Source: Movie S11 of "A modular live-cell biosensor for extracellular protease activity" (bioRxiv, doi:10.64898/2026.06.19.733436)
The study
The authors build a genetically encoded sensor for proteases that cut outside the cell, and test versions of it in cultured human cells. The sensor spans the plasma membrane, with mEGFP outside and the red protein FusionRed (FR), carrying a nuclear localisation signal, inside. By design, a cut at the outer site sheds mEGFP; a second cut by γ-secretase then frees FR to enter the nucleus.

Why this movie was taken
It tests a candidate sensor for the cell-surface protease ADAM17, using a cleavage site from TGFα. HEK293T cells are live-imaged by spinning-disk confocal. Six conditions, two per row: no-site control sensor with DMSO (vehicle) or anisomycin; TGFα-site sensor with DMSO or anisomycin; TGFα-site sensor pretreated with DMSO or p38 inhibitor (p38i), then anisomycin. Each shows overlay (mEGFP cyan, FR magenta), mEGFP alone and FR alone (grey). Stimulus is added at time 0; the clock runs from -20 to 230 min, about 10 min per frame. Scale bars 10 µm.

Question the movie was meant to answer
Does the location or brightness of mEGFP and FR change over time, and does this differ between the six conditions?

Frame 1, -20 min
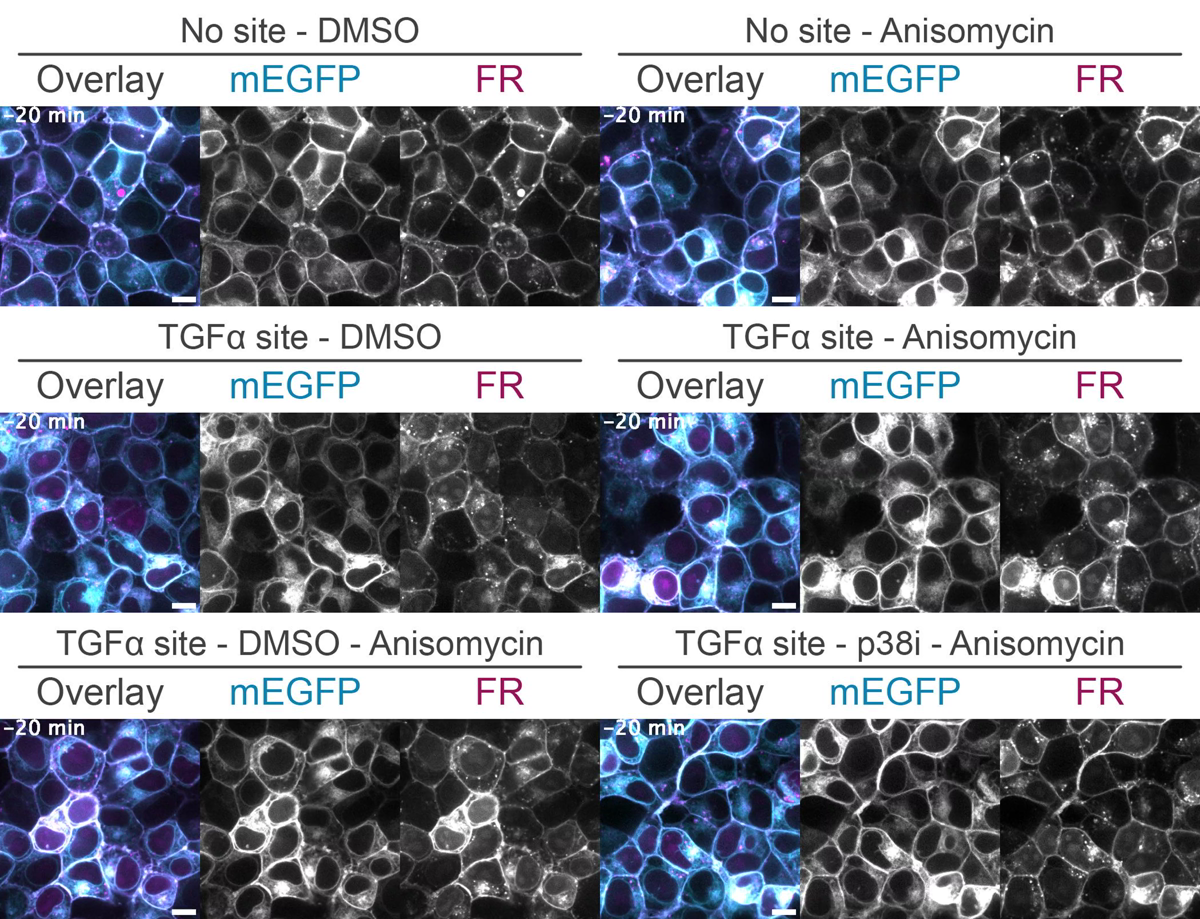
These HEK293T cells carry a two-step reporter of surface proteolysis. Intact sensor spans the membrane, holding mEGFP outside and FR inside; by design, an outer cut sheds mEGFP, then γ-secretase frees FR, whose localisation signal takes it into the nucleus. In other work, ADAM17 releases TGFα from cells, and stress signalling through p38 increases its activity. Anisomycin stalls ribosomes and activates p38, so the experiment asks whether it drives cleavage, whether that needs the TGFα site, and whether p38i blocks it. Because anisomycin also stops synthesis of new sensor, the no-site cells must show how much signal is lost without specific cutting.

Before stimulus, no-site cells hold largely intact sensor: mEGFP and FR together outline the cell borders, and nuclei are dark in both. TGFα-site cells also carry surface mEGFP, but many nuclei already contain FR, strongest in a few high expressors, so the site is probably being cut at a basal rate, by ADAM17 or another protease. Perinuclear mEGFP and rims around nuclei suggest sensor still in the ER and Golgi, beyond the reach of surface proteases. FR-rich puncta with little mEGFP are probably endolysosomes, where acid dims mEGFP while FR persists. Expression varies widely, so each cell is best compared with itself.

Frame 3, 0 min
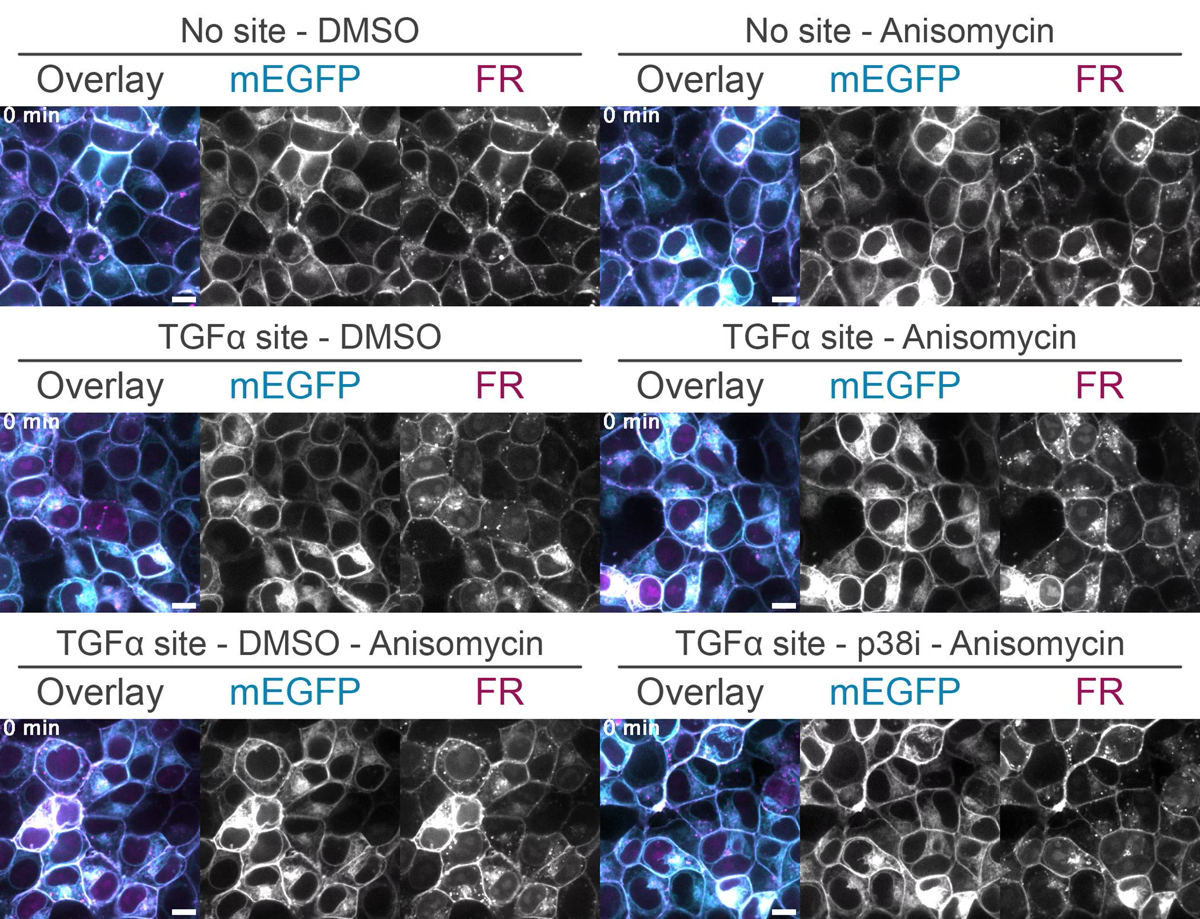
The reporter stays close to steady state over these 20 minutes, so sensor delivery to the surface and its loss by cleavage, endocytosis and degradation are probably roughly balanced. In no-site cells, mEGFP and FR still trace the same borders and nuclei remain dark in both, whereas many TGFα-site nuclei keep their FR while surface and perinuclear mEGFP persist. This supports a slow, site-dependent basal cut, with nuclear FR reflecting its accumulated history rather than a new burst.

In the p38i condition, several nuclei also hold faint FR. That does not show that basal cleavage is independent of p38, because FR released before the inhibitor acted could still be there. The cells shift against one another and FR puncta move in and out of the focal plane, which accounts for most of the local brightness changes.

With the stimulus only now being added, this is the baseline for judging any anisomycin response.

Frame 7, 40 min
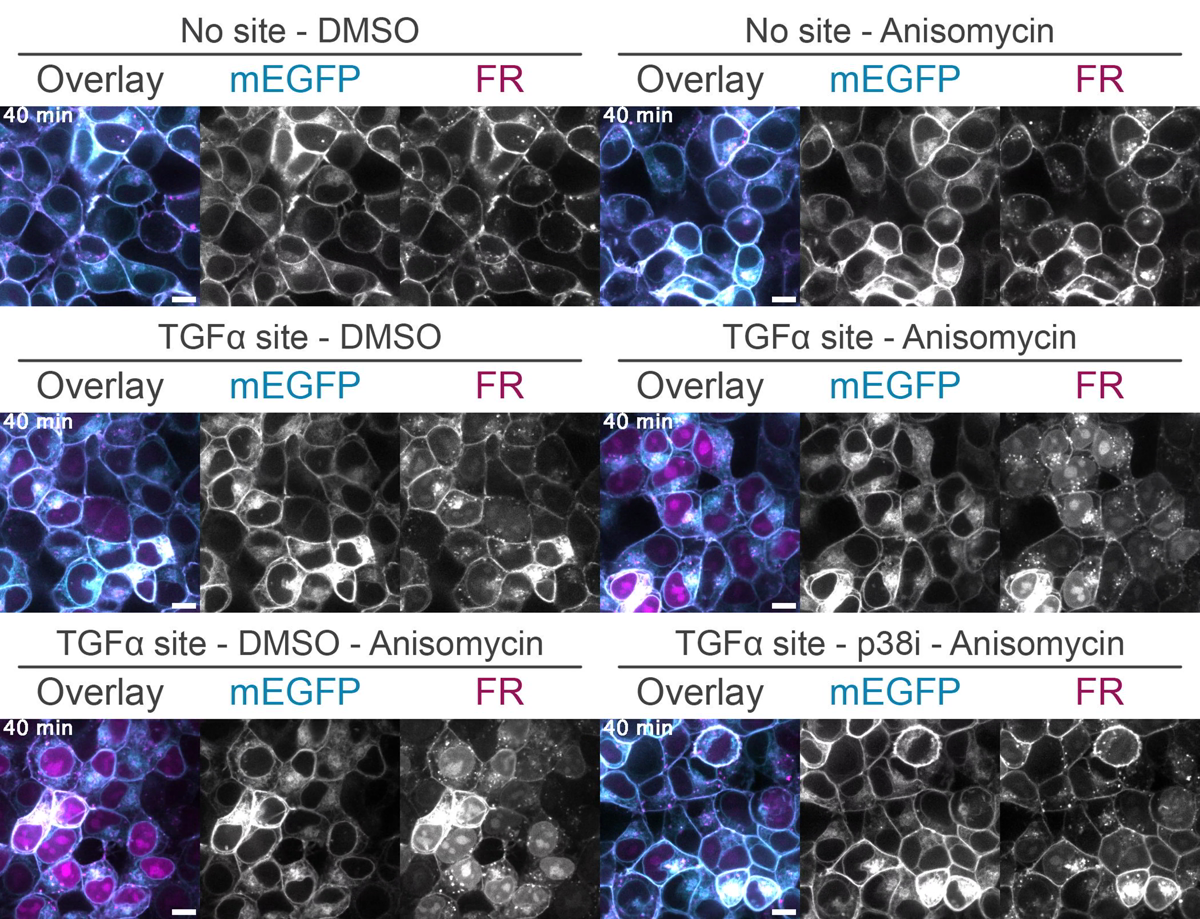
Anisomycin has now triggered cleavage of the TGFα-site sensor. In both anisomycin conditions without p38i, nuclear FR changes little by 10 min, then climbs: from about 20 min in the DMSO-pretreated cells and mainly from 30 min in the others. By 40 min it is roughly double its starting level in a typical nucleus, although several cells remain dim, so cells respond at different speeds. Meanwhile total mEGFP drops by about a fifth, fading from many borders but persisting around the nucleus, as expected if a surface protease sheds only sensor it can reach. The lag probably covers p38 activation, ADAM17 activation, the γ-secretase cut and nuclear import. The incoming FR brightens compact intranuclear bodies already faintly visible in some nuclei at baseline. They are probably nucleoli, where clusters of basic residues can bind RNA (shown for a ribosomal protein, PMC2668802).

No-site cells given anisomycin keep mEGFP and FR on their borders and their nuclei dark, so stopped synthesis alone does not explain the response. TGFα-site cells in DMSO show no comparable nuclear rise. With p38i, borders stay bright and nuclear FR remains faint, so most of this early cleavage requires p38 signalling. ADAM17 is the likely protease, but these conditions do not identify it directly.

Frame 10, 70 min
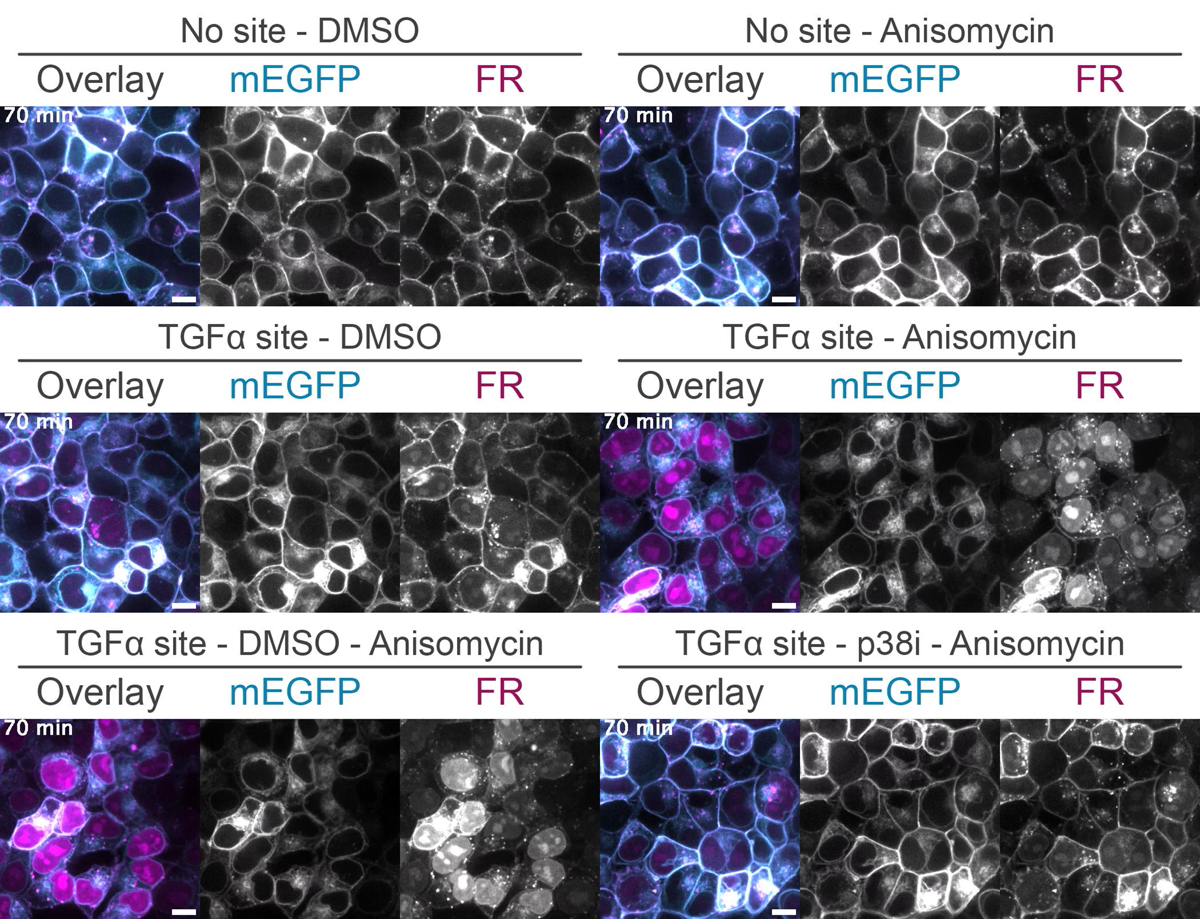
Cleavage of the TGFα-site sensor continues past its initial burst, now draining the remaining surface pool. In both anisomycin conditions without p38i, total mEGFP falls to somewhat under 60% of its starting level, fading from the borders even in the high expressors, while nuclei grow brighter in FR than at 40 min. Little FR remains on most borders that have lost mEGFP, so γ-secretase probably clears the membrane stubs soon after shedding. A companion movie of this study fits: with the γ-secretase inhibitor DAPT, PMA-treated cells lose mEGFP but keep FR on their borders.

The mEGFP that persists lies mostly around the nucleus and in tight rims that are probably ER and nuclear envelope. With synthesis blocked, sensor leaving this store is probably cut on reaching the surface and not replaced.

No-site cells in anisomycin still carry both markers on their borders, with dark nuclei. With p38i, borders also stay bright and nuclear FR remains faint, so protection holds through 70 min. One p38i cell divides between 50 and 70 min and both daughters keep the sensor. TGFα-site cells in DMSO show no nuclear burst, but their border FR has risen by about a third since the start while mEGFP rose much less: intact sensor is accumulating at the surface.

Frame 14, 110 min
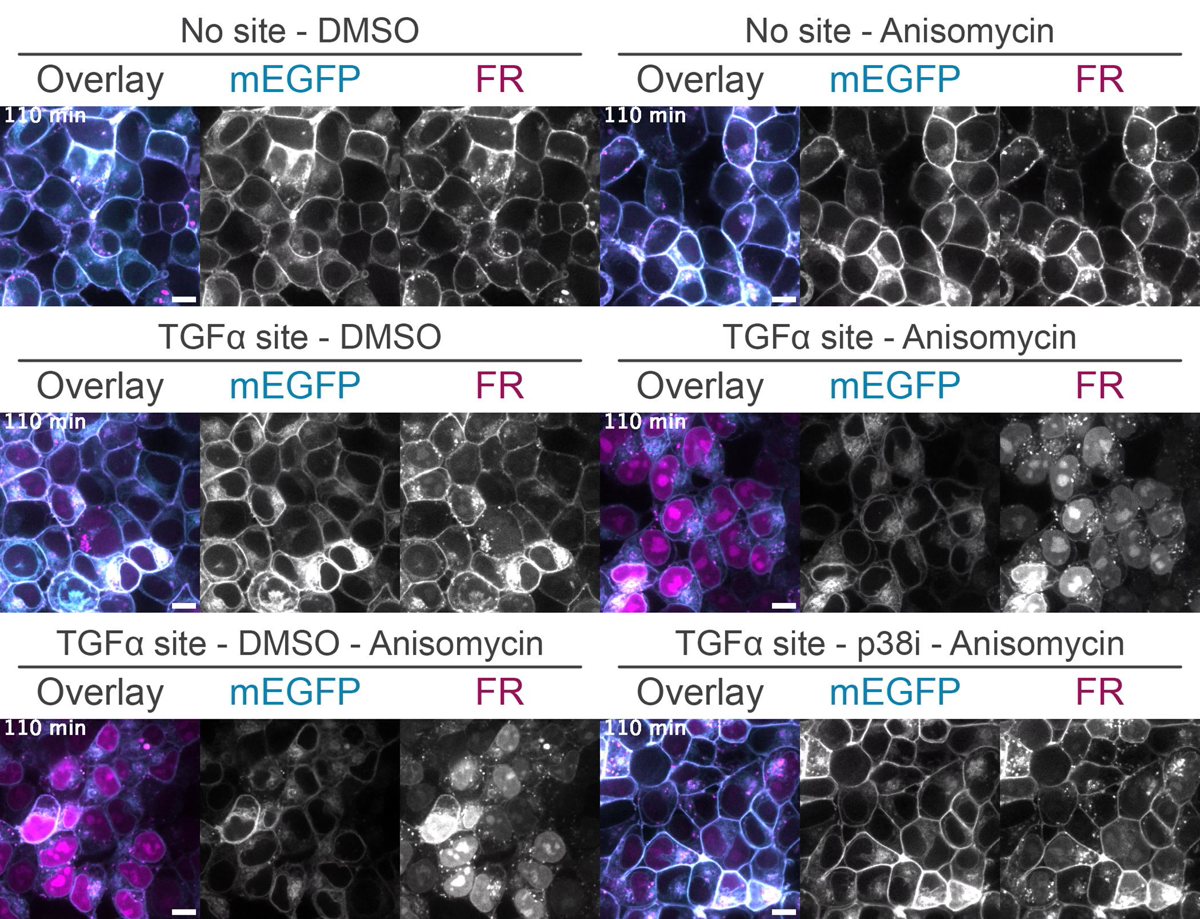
Cleavage of the TGFα-site sensor has moved from burst to slow depletion. In both anisomycin conditions without p38i, mEGFP dims gradually to a little under half its starting level, now around the nucleus as well as at the borders, while nuclear FR stays strong but has stopped rising. Most releasable FR has probably already entered the nucleus, and its persistence there suggests slow export and turnover. Perinuclear sensor is probably still trafficking outward and being cut, although degradation could also drain this store. The thin mEGFP rims around nuclei may be a slowly exported ER fraction.

No-site cells in anisomycin offer a useful contrast: their borders remain bright in both markers while the mEGFP haze inside several cells thins. This would fit sensor leaving the secretory pathway and staying intact at the surface, though shifts in focus contribute. It also argues against bleaching or blocked synthesis as the main cause of TGFα-site mEGFP loss. With p38i, borders stay bright and nuclei largely faint, so there is still no delayed burst. TGFα-site cells in DMSO go the opposite way from the stimulated ones: FR keeps building up on their borders with only a small nuclear gain. No-site cells in DMSO change far less, so basal cutting may be easing in these undisturbed cells, letting sensor survive longer at the surface.

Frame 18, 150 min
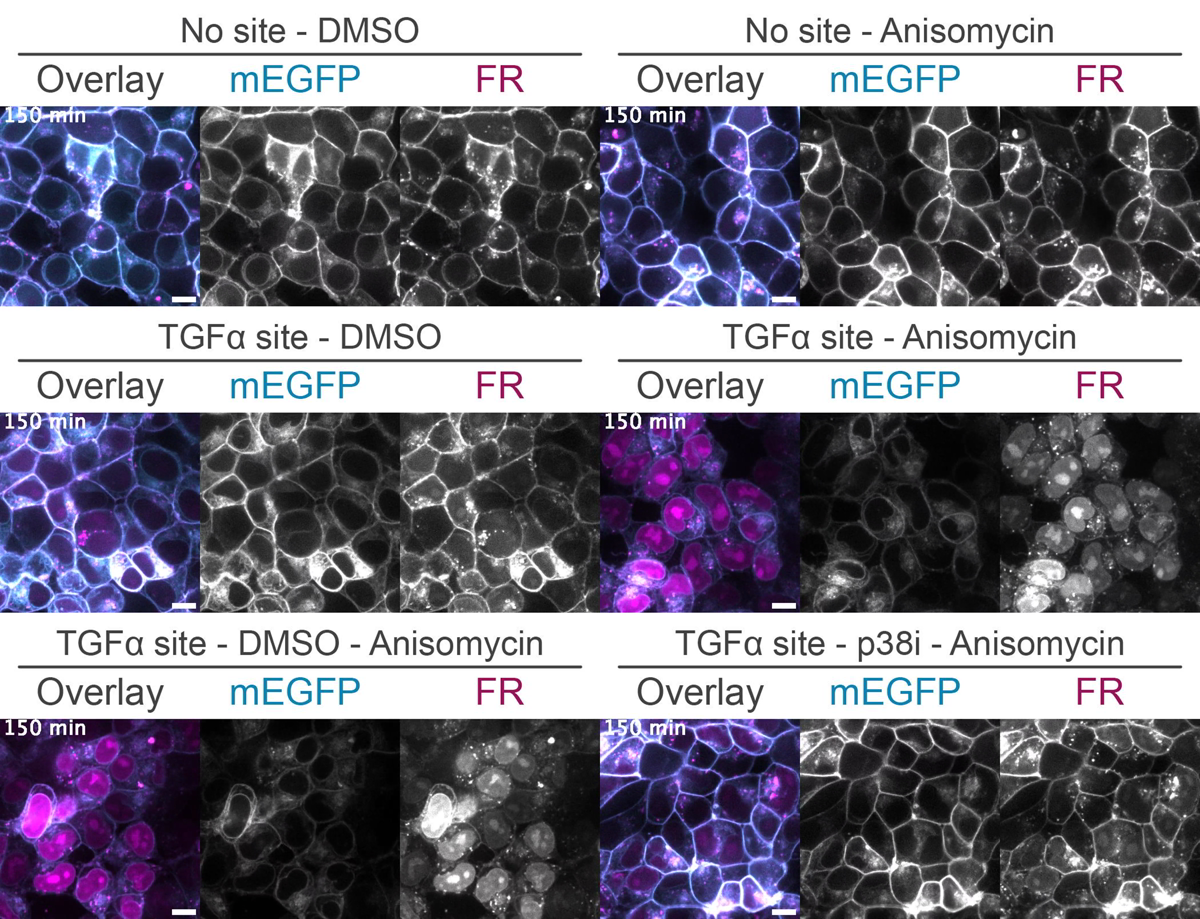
The TGFα-site cells given anisomycin have now lost most of their cleavable surface sensor. In both conditions without p38i, mEGFP is down to a little over a third of its starting level, and what remains is compact patches beside the nuclei, probably Golgi, plus faint nuclear rims and thin surface outlines. Nuclear FR and its probable nucleolar bodies hold roughly steady. With little surface sensor left to cut and synthesis presumably blocked, this does not show that the protease has switched off: nuclear FR records past cleavage, while the slow mEGFP loss leaves room for continued processing.

The p38i cells receive the same anisomycin yet keep bright borders around fairly clear interiors, as no-site cells do. Sensor in both therefore probably survives once it reaches the surface, which favours cleavage over general degradation as the cause of the TGFα-site loss. Some p38i nuclei retain faint FR, consistent with basal or residual cutting, but no burst has appeared by 150 min.

In the DMSO condition two TGFα-site cells enter mitosis: their mEGFP nuclear rims break up at 110-120 min and both have divided by 150 min, with sensor still on the daughters' membranes. Their neighbours keep gaining border FR, so unstimulated cells go on accumulating sensor.

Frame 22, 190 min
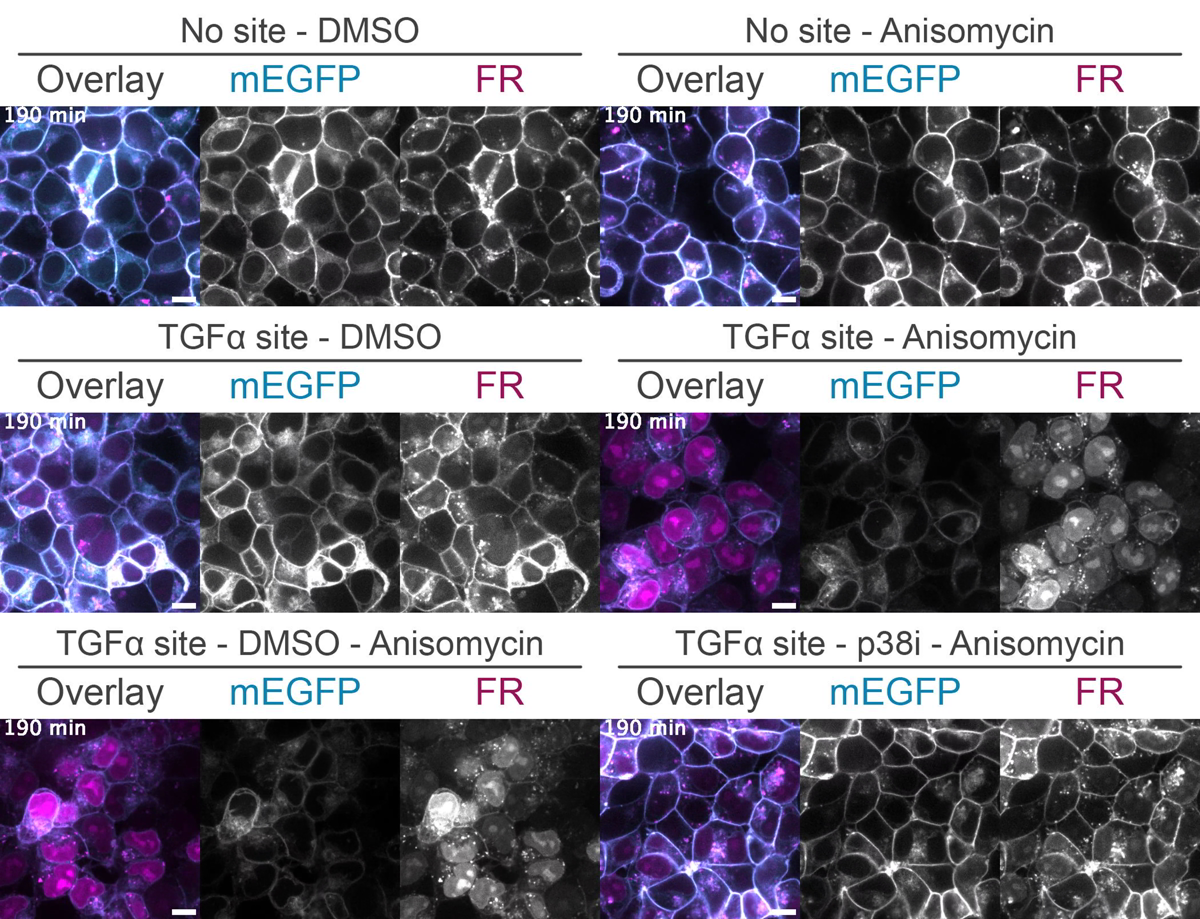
Site-dependent cleavage of the TGFα-site sensor has become too slow to stand out. In both anisomycin conditions without p38i, residual mEGFP still falls, by about a tenth between 150 and 190 min to just under a third of its starting level, but p38i cells lose mEGFP at least as fast over the same interval. This late loss may therefore be general turnover of unreplaced sensor, or bleaching, as much as shedding. Nuclear FR remains strong but has begun to dim, so with little new FR arriving, its slow degradation or export may now be showing. The apparent gain of perinuclear mEGFP in a few high expressors comes as the cells shift through focus, so it is not evidence of new synthesis. The remaining sensor is probably slow to exit the ER and Golgi or poorly accessible to the protease, but weaker protease activity would look similar.

Cells with p38i still keep both markers on their borders and only faint nuclear FR, so the block holds past three hours. FR-rich puncta are prominent inside these cells and in no-site cells given anisomycin, suggesting that uncut surface sensor is slowly endocytosed and sent to lysosomes without releasing FR to the nucleus. In TGFα-site cells in DMSO, border FR is now well over half again its starting level and border mEGFP about a fifth higher, so synthesis more than offsets basal cutting.

